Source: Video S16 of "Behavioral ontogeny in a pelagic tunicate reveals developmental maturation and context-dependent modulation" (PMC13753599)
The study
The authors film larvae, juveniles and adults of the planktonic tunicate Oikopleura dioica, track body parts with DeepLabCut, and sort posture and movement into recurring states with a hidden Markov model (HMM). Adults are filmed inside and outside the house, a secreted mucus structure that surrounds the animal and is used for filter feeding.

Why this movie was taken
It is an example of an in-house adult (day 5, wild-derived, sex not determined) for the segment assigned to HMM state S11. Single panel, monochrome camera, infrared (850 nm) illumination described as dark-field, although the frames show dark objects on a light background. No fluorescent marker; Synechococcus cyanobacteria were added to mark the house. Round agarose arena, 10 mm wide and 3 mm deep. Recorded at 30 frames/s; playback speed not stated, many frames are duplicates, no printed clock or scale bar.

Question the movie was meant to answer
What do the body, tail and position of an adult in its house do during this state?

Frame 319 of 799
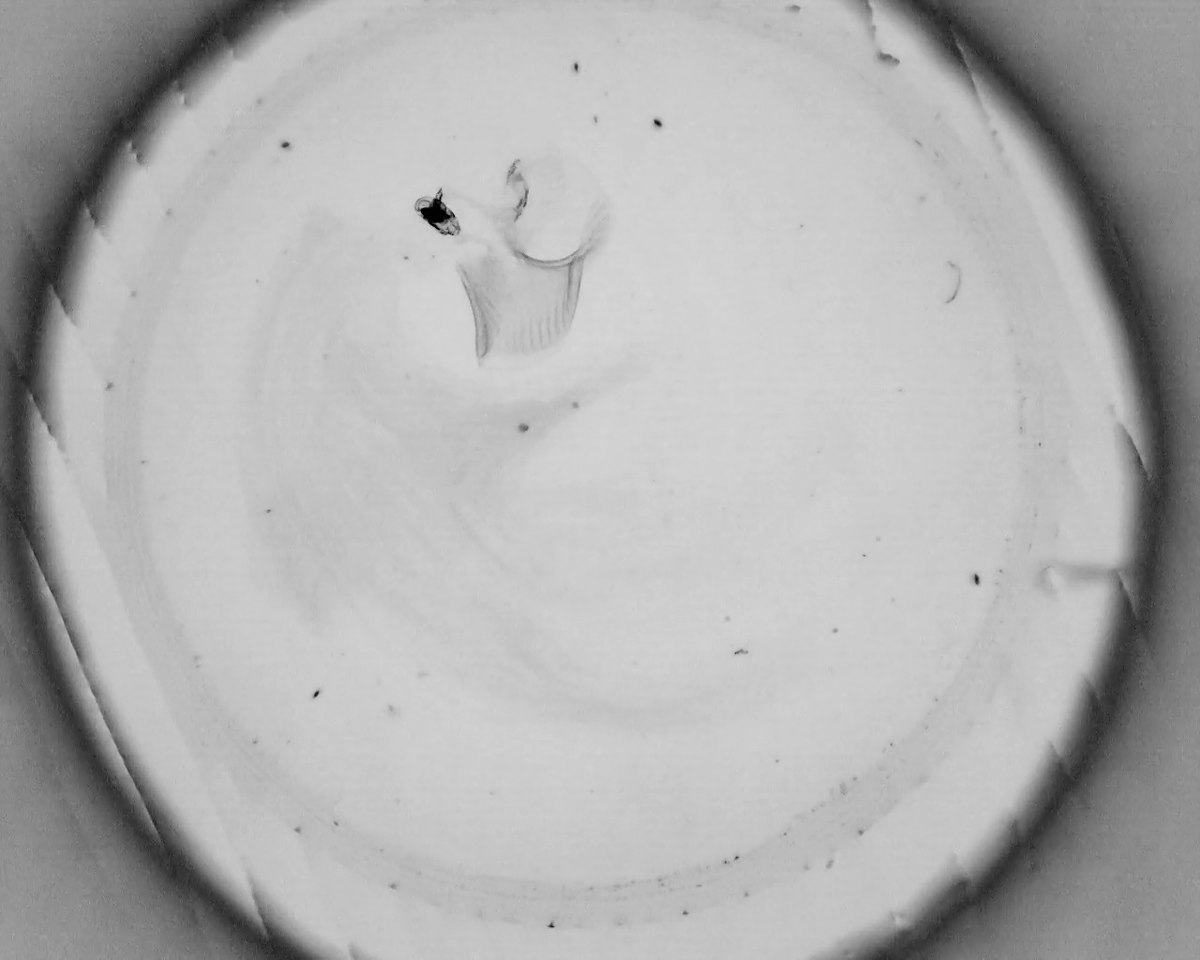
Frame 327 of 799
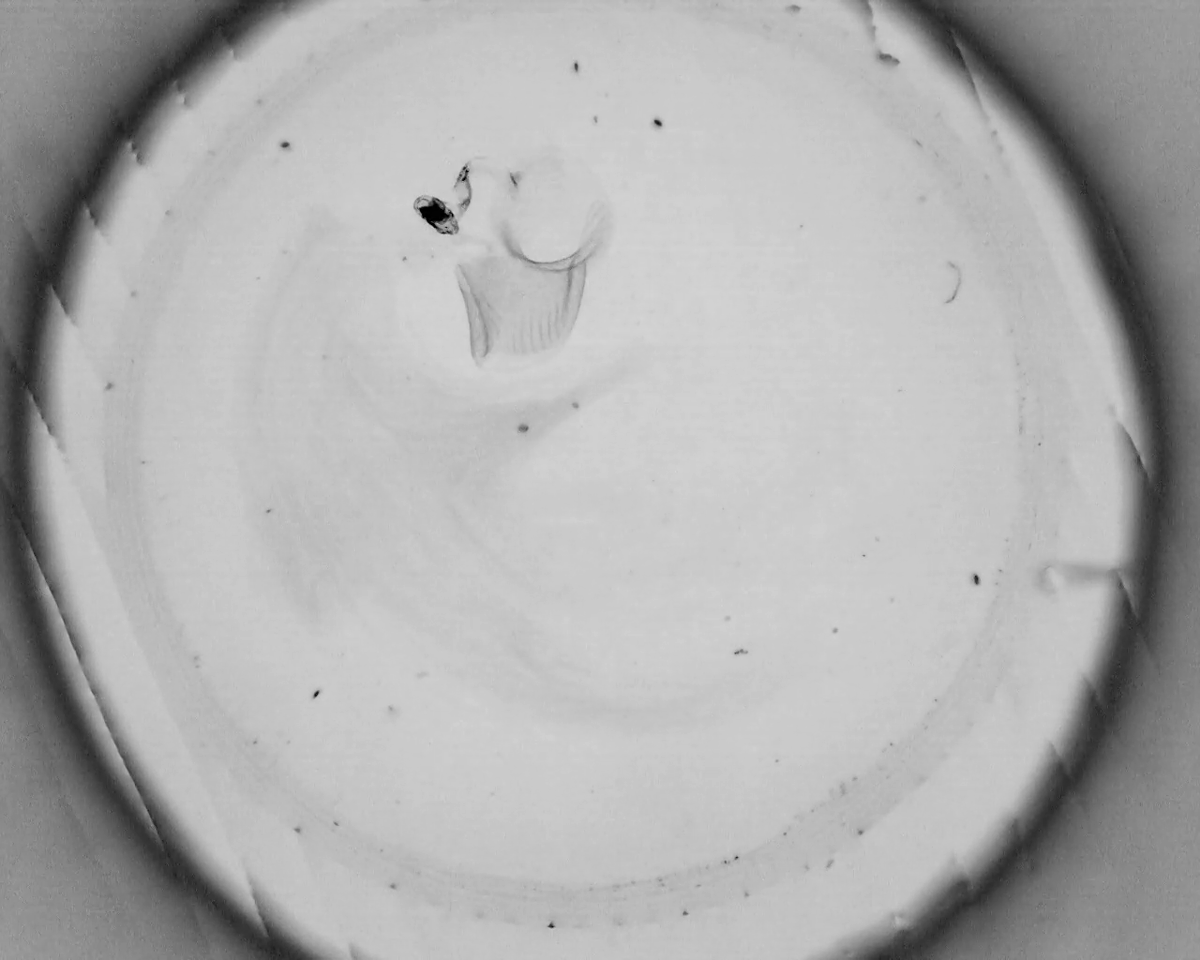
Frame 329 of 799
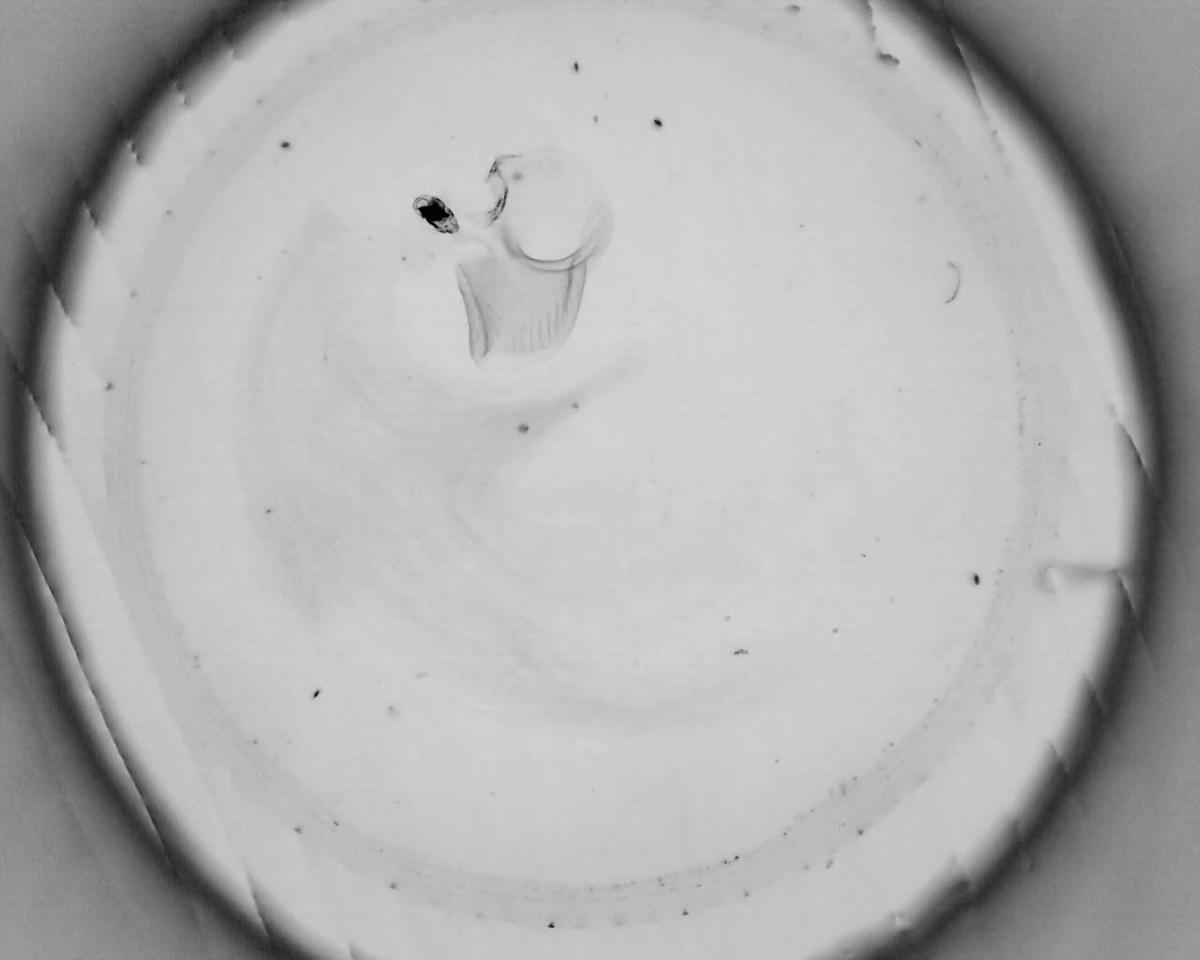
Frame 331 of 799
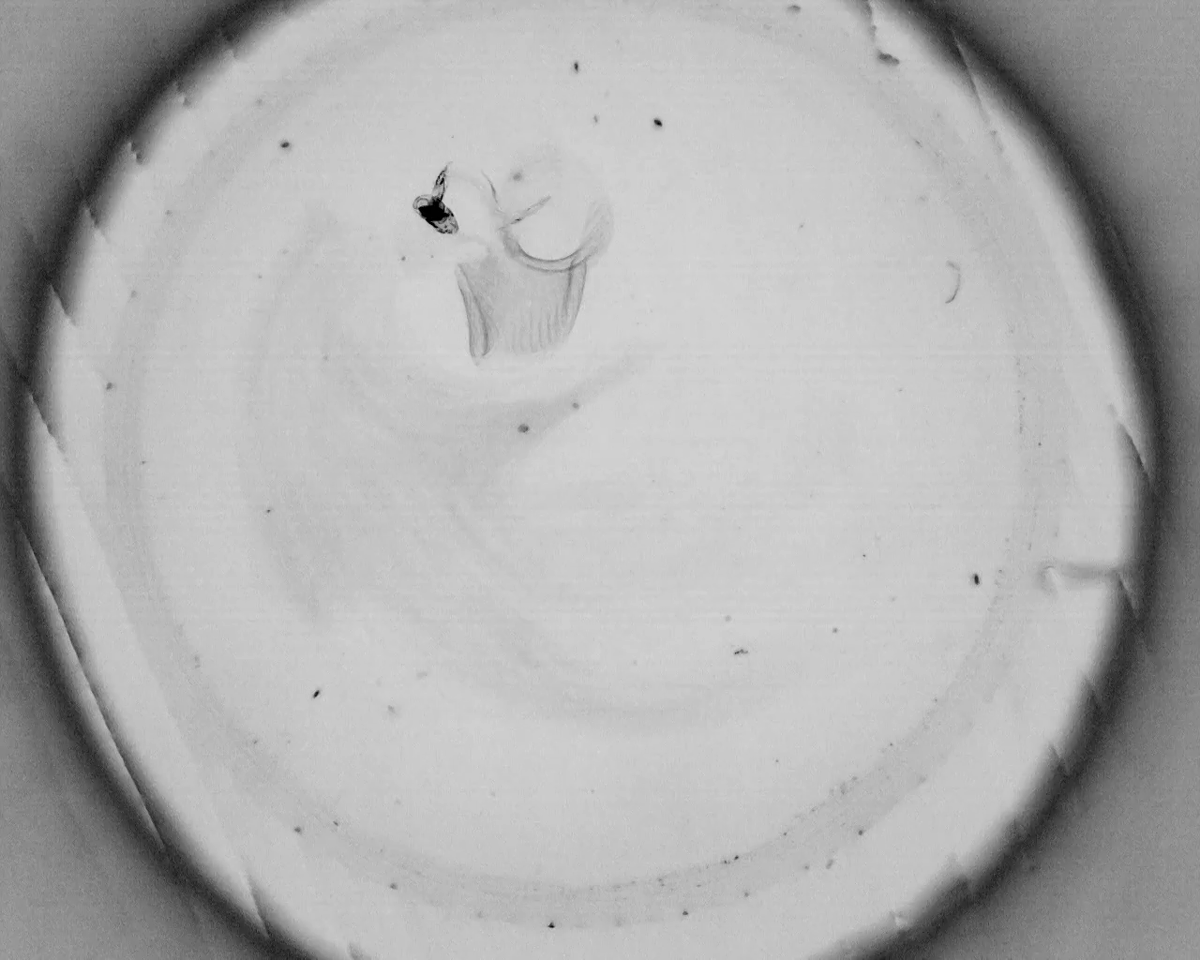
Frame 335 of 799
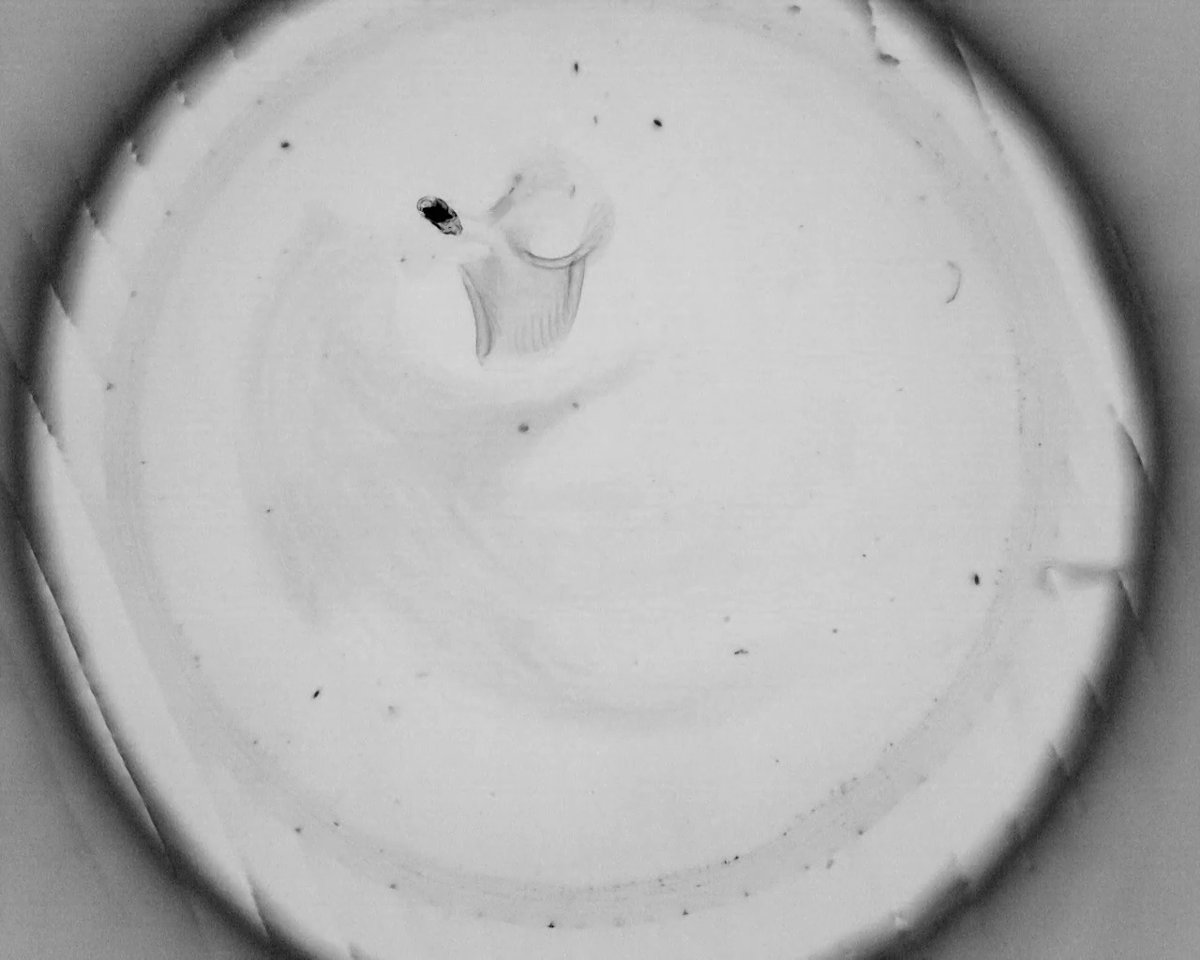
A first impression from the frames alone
Near-regular micro-lapses in the beat, very even at first and slower and more variable before the long arrest. Seen in the notes: flattened strokes near 245, 267, 289, 311, 335, 357 and 381 are 22-24 frames apart. After the deeper lapse at 381-391 they fall near 423, 455, 483, 505, 537, 563 and 590, at 22-32 frames, and the arrest follows. Each comes with a small filter narrowing and trunk step, so they are unlikely to be purely a strobing artefact. Inference: a slow rhythm of about four to six beats gates the tail oscillator, or feedback from house pressure interrupts it, and the drift in interval may herald the arrest. Function as a filter-clearing stroke is a guess.

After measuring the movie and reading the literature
A flattened tail stroke briefly deflates the house
In two movies of a small sea animal feeding inside its mucus house, the tail makes a flattened stroke every few beats, the food filter collapses by about a tenth and refills, and these lapses do not slow down steadily before longer pauses.

Inside its house, Oikopleura pumps water with its tail, and the pumping keeps the food filter stretched. The first reader saw flattened strokes at fairly even intervals with small filter narrowings. That is correct. Tracing the filter gives a sawtooth: in 14 of 14 events from frame 245 to 589 it drops, on average from about 106 to 93 px, within a few frames, then usually refills over 10-18 file frames while the trunk steps about 5 px. Edge jitter at rest is 0.2 px.

What was not tested comes first: pressure, flow, nerve activity and cleaning were not measured, and the main movie cannot show whether tail or filter moves first.

Strobing was the first suspicion, because the main movie undersamples the tail. It fails: the filter changes smoothly between frames, and a second movie, S15, with 6-7 frames per beat, shows the same train. There the abnormal tail pose comes before the filter's movement in 8 to 11 of 11 isolated lapses, depending on how sensitive the filter threshold is. The rest are ties, and the filter is never first. The tail keeps moving in these lapses, unlike in two true arrests in that movie. Lapses begin at a fixed point of the beat in both movies, beyond all 2,000 random sets. Spacing in steps of one beat is suggestive, but was tested after seeing the data and partly follows from the fixed phase.

The timing claim is half right. Six intervals from 245 to 379 are very even (22.3 +/- 0.8) and later ones are longer and more variable. But intervals before 223 were irregular too, no progressive slowing leads to the arrest, and the interval just before it is the shortest. Slowing as a herald of arrest is not supported. A lapse shortly before three of three arrests is too few to claim.

Why the stroke fails is open. The filter reaches nearly the same width before each collapse, which fits a pressure trigger; but in S15 it sat at that level for 45 frames without a lapse. An internal rhythm and sensory feedback are about equally plausible.

The wider phenomenon is known. Work on the same species describes periodic tail arrest, backflow, filter relaxation and reinflation. The source paper does not describe it in the passages and supplementary figures examined. What may be new is the small form: one abnormal stroke, locked to the beat, without the tail stopping, in one or two animals. An unavailable 2018 paper may already contain it.

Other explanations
(a) Strobing of a steady beat. For: the main movie undersamples the tail (tail lag-1 autocorrelation near 0). Against: smooth filter sawtooth, trunk step, and S15 with a resolved beat. Likelihood 0.03.
(b) Filter or house valve buckles first. For: 3 of 11 ties at the most sensitive threshold, so a lead of under one frame is possible; pre-collapse width is nearly constant (CV 0.7%), as is the S15 pre-collapse edge (124.0-124.6 px). Against: filter first in 0 of 11; in S15 the edge sat at 124.3 px over frames 160-205 without a lapse, and in the main movie a plateau before 217 had the left edge further out, though total width there was smaller, about 97 px. Likelihood 0.12.
(c) Pressure or stretch feedback makes the animal drop a stroke. For: the deepest isolated collapse (379) has the slowest refill and longest next interval. Against: depth versus next interval is not significant (rho -0.45, p 0.11, n=14), depth versus previous interval none (rho 0.04). Likelihood 0.4, compatible with the main explanation.
(d) Slowing heralds the arrest. Against: no trend in the main movie; S15 intervals before its two arrest episodes were 69 and 30. A lapse does come shortly before 3 of 3 arrests that follow a beating run (14 file frames; 9 and 8 frames), but arrest onset and lapse may be one event and n is 3. Likelihood 0.1.
(e) Reaction to the small arena or dense cells: untested.

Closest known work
PMC10688231 (J R Soc Interface 2023), opened (text only, its figures and videos not seen). Same: O. dioica in its house, beating 'punctuated by periodic arrest'; arrest depressurises the house, the filter relaxes, renewed beating reinflates it, and particles detach. Its Figure 5 shows one arrest with reversed flow from about 0.10 to 0.25 s. Different: in the passages read it describes the tail stopping; I found no interval sequence, filter-width time course or beat-phase test. Left as new at most: the single abnormal stroke within continued beating (S15), its fixed phase, and the interval series. Conley et al. 2018 (Limnol Oceanogr), cited there for filter self-cleaning, was not available and may already contain this. PMC13753599 is the source paper (opened).

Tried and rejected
An earlier reading, tail first in 11 of 11, was threshold dependent; retested and narrowed. Stroke counting in the main movie was unreliable (1-4 peaks for similar intervals), so the claim of four to six beats is not verified there. Trunk angle flipped sign and was dropped. S4 and S14 filter-change traces were too sparse or mixed with tail motion. Depth versus previous interval: none. Literature searches gave no closer paper.

